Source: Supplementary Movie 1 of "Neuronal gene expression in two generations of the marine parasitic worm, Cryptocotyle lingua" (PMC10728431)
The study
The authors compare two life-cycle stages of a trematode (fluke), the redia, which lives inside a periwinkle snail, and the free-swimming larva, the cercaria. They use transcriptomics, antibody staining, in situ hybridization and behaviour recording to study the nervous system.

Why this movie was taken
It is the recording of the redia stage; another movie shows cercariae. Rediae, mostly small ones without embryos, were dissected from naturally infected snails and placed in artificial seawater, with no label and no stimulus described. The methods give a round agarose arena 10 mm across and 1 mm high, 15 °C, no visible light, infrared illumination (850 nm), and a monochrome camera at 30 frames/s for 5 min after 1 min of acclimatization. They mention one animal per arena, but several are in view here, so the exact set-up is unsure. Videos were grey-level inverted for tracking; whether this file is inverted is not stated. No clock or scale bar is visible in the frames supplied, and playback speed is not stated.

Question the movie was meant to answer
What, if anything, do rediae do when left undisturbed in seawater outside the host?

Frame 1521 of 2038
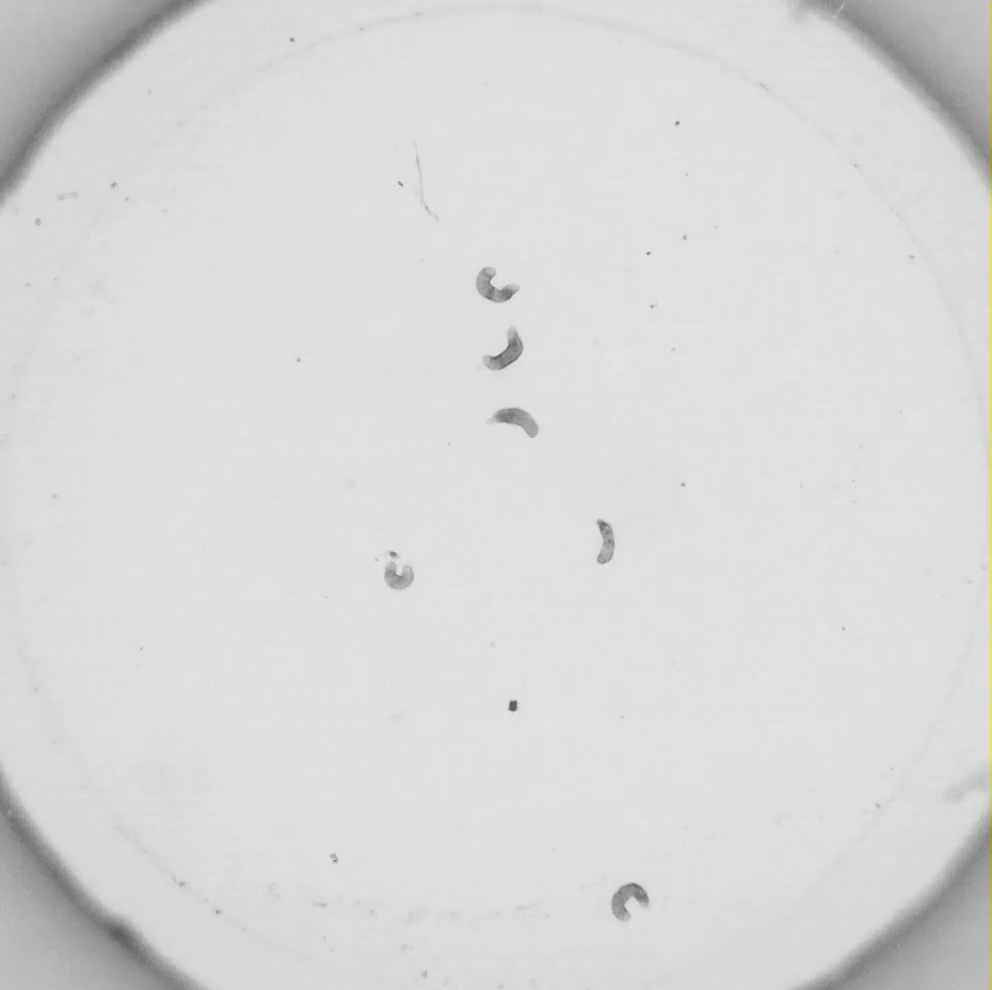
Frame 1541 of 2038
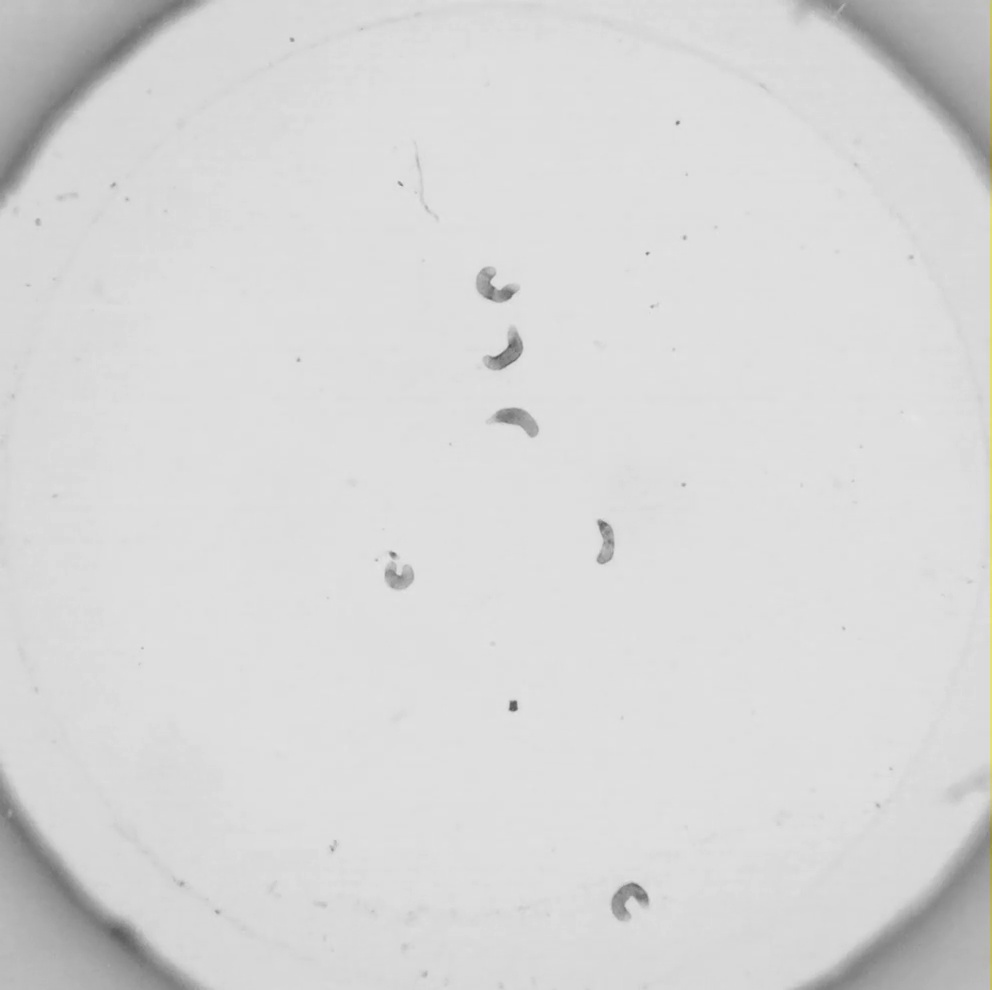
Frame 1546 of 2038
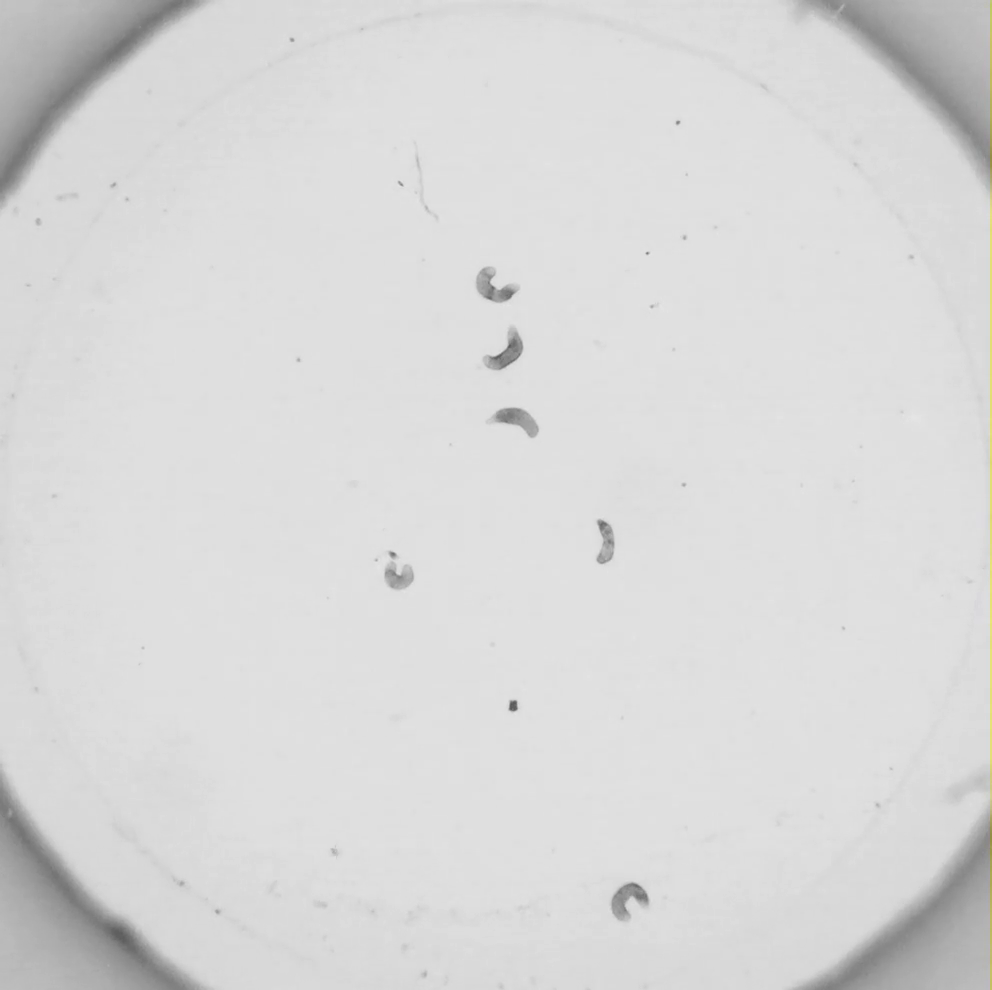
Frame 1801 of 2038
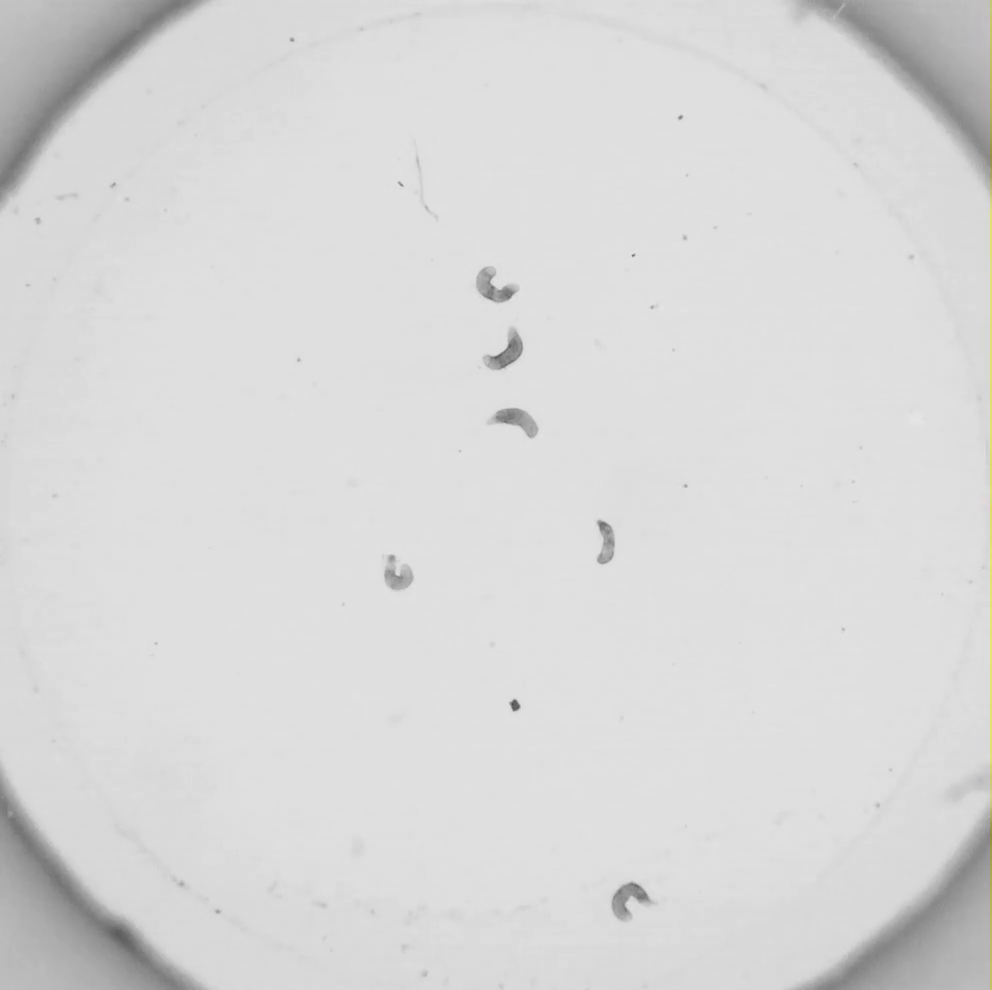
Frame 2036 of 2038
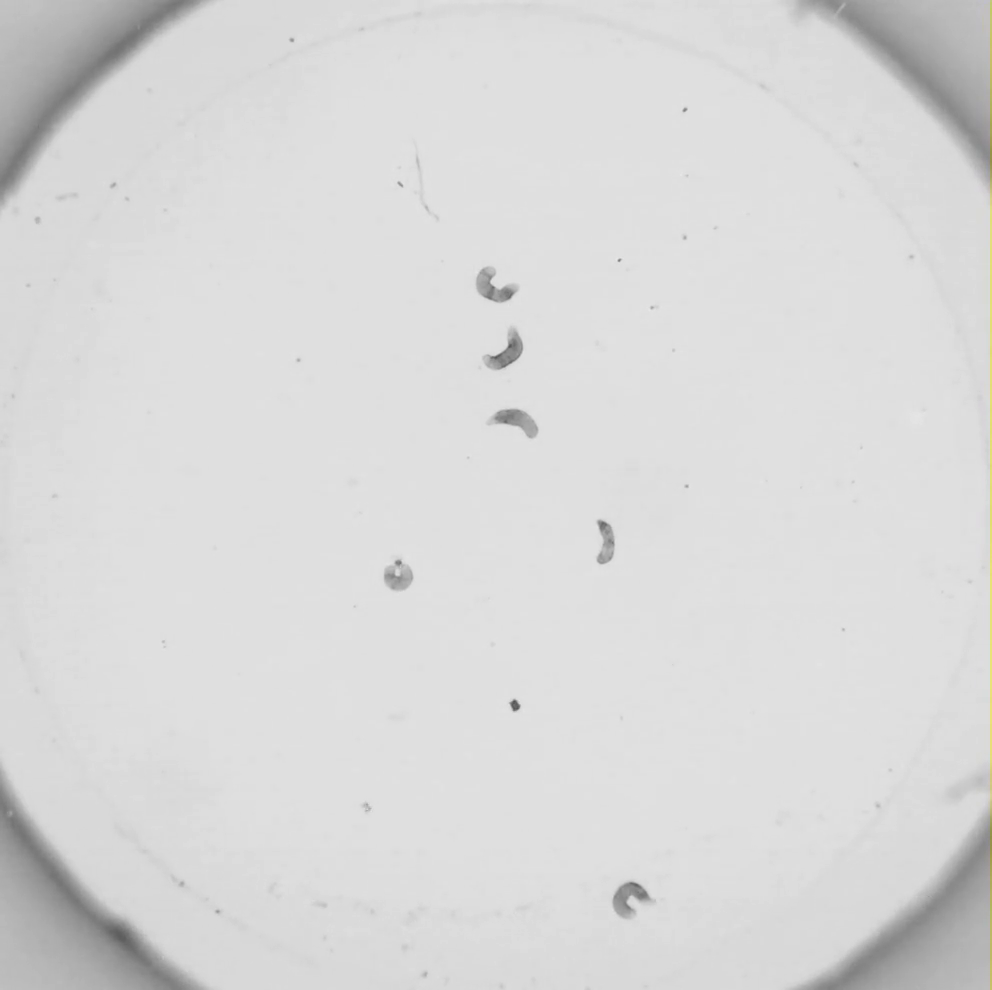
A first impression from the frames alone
A resting redia draws out a thin end process, holds it, then curls its other end. Seen: through about frame 1687 this animal is a blunt C. Between about 1741 and 1801 one pale end swings outward and narrows into a thin process. It stays out to the last frame while the opposite arm slowly curls inward and the gap narrows. Neighbours and arena marks do not share the change. Known: in fluid-filled muscular sacs, circular muscle can lengthen an end and longitudinal muscle on one side can bend the body. Inference: this may be a two-step probing act (extend and hold at one end, then shorten at the other) that failed to become a crawling step because nothing gripped the floor. If so, a redia outside its host can still start a coordinated body-wall programme after long quiescence. A strand of mucus, tissue or gut content released from the end is the main alternative.

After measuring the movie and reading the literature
A resting fluke redia stretches and curls once
One of six nearly still fluke rediae once pushed out a tapered end while its other end began to curl, most likely an ordinary slow stretch and not shown to be a two-step crawling attempt.

Three tests that the strong reading needs cannot be run here: whether muscle drives the change, which end carries the mouth, and whether it repeats. The only other movie shows a cercaria.

Rediae are sac-like fluke larvae that live in snails. Six lie almost still in seawater. The first reader saw the lowest one draw out a thin end, hold it, then curl its other end, and proposed a two-step probing act.

The movement is real in this 1 of 6 rediae. In a frame fixed to its body, the pale tip stayed put for about 1700 frames and then advanced about 7.5 px between frames 1737 and 1805. Darkness grades from body into process, the end narrows, and nothing detaches. Over the same interval the edge redia has 116 changed pixels, and the other five 0, 0, 2, 0 and 1. An earlier jolt shared by all objects ended over 200 frames before.

The order is not established. Fits on unsmoothed pixels start the tip at 1736-1744 and the curl at 1728-1744, so the two cannot be separated. A cruder threshold detects the slow curl 52-80 frames after the tip, so a modest lag remains possible. The tip also begins to shorten after about 1980 rather than being held to the end.

Nor was the scene at rest beforehand: this redia's arm had crept inward for most of the movie, and at least three of six rediae changed shape slowly before the event.

The best explanation is an ordinary slow stretch with bending. Continuity, tapering and later shortening are seen; muscle and coupling between the ends are inferred. Released or protruding material is less likely but not excluded: the end's total darkness rose by 16% before falling somewhat. A failed crawling step is not supported: no clear order, no repeat, and no test of grip. Another redia has a similar tapered end from the first frame.

The paper already summarises this movie as "spontaneous slow wiggling" not qualified as behaviour, and its centre tracking with a 200 µm/s threshold would miss a change of posture. Fig. 1, Fig. 4 and Supplementary Fig. 1 plot no redia movement. Elsewhere live rediae are said to stretch and contract (PMC11017974). What is left as new is one timed example in one animal, which is of low interest.

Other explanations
1. Two-step probing or failed crawling programme: about 8%. For: a simple threshold detects the curl 52-80 frames after the tip. Against: fitted onsets coincide, the arm had already been creeping, no cycle repeats. Grip on the floor was not and cannot be tested here; the clip ends during the event.
2. Strand of mucus, tissue or gut content, or pharynx/gut protrusion or leakage through an injured end: about 13%. For: paler than the body, dissected animals, +16% end darkness. Against: graded continuity, narrowing of the existing end, no drift, later shortening, far-end bending at a similar time. A faint smudge at x about 664 is present and stationary from the start and is separate.
3. Embryo pushing the wall, or osmotic/dying change: about 3%; not testable. The long plateau and abrupt onset do not favour slow swelling.
4. Camera drift, jolt, focus or compression: about 1%; other animals, debris and corners do not share it.

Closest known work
Nearest: PMC10728431 (opened), same animals and movie, summarised as slow wiggling. Left as new: only a per-animal time course of one event.
PMC11017974 (passages opened): live freshwater rediae "stretch and contract"; distance moved by a point over 2 s was measured, and stretched and contracted lengths photographed in culture. Same: elongation and shortening outside the host. Differs: other species and medium, no end-by-end time course.
PMC6320615 (passages opened): review of soldier and reproductive rediae, including Heterophyidae and in vitro culture. Same: active rediae outside the host. Differs: no kinematics.
PMC4571110 (not opened; abstract opening only): body-wall muscle in cercariae to adults, not rediae.

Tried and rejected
Thin-piece area by morphological opening was noisy and its late fall partly reflects the opening size. A translation-only body frame overstated the curl because the crown rotates by 4-5 degrees late; rotation was removed. The first onset estimate used smoothing over 7 kept frames (28 movie frames), so a 12-frame lead of the curl could not be trusted; onsets were refitted on unsmoothed pixels (pose still smoothed) at five thresholds, and the claim that the curl may lead was dropped. The jolt as trigger: no link can be claimed. Movie 2 cercaria peak speed, about 8-9.6 px/frame, fits real-time playback against the speed mode near 2.7 mm/s in Supplementary Fig. 1, but only indirectly dates Movie 1. A water-flow tracker gave no usable tracks in two of three regions.

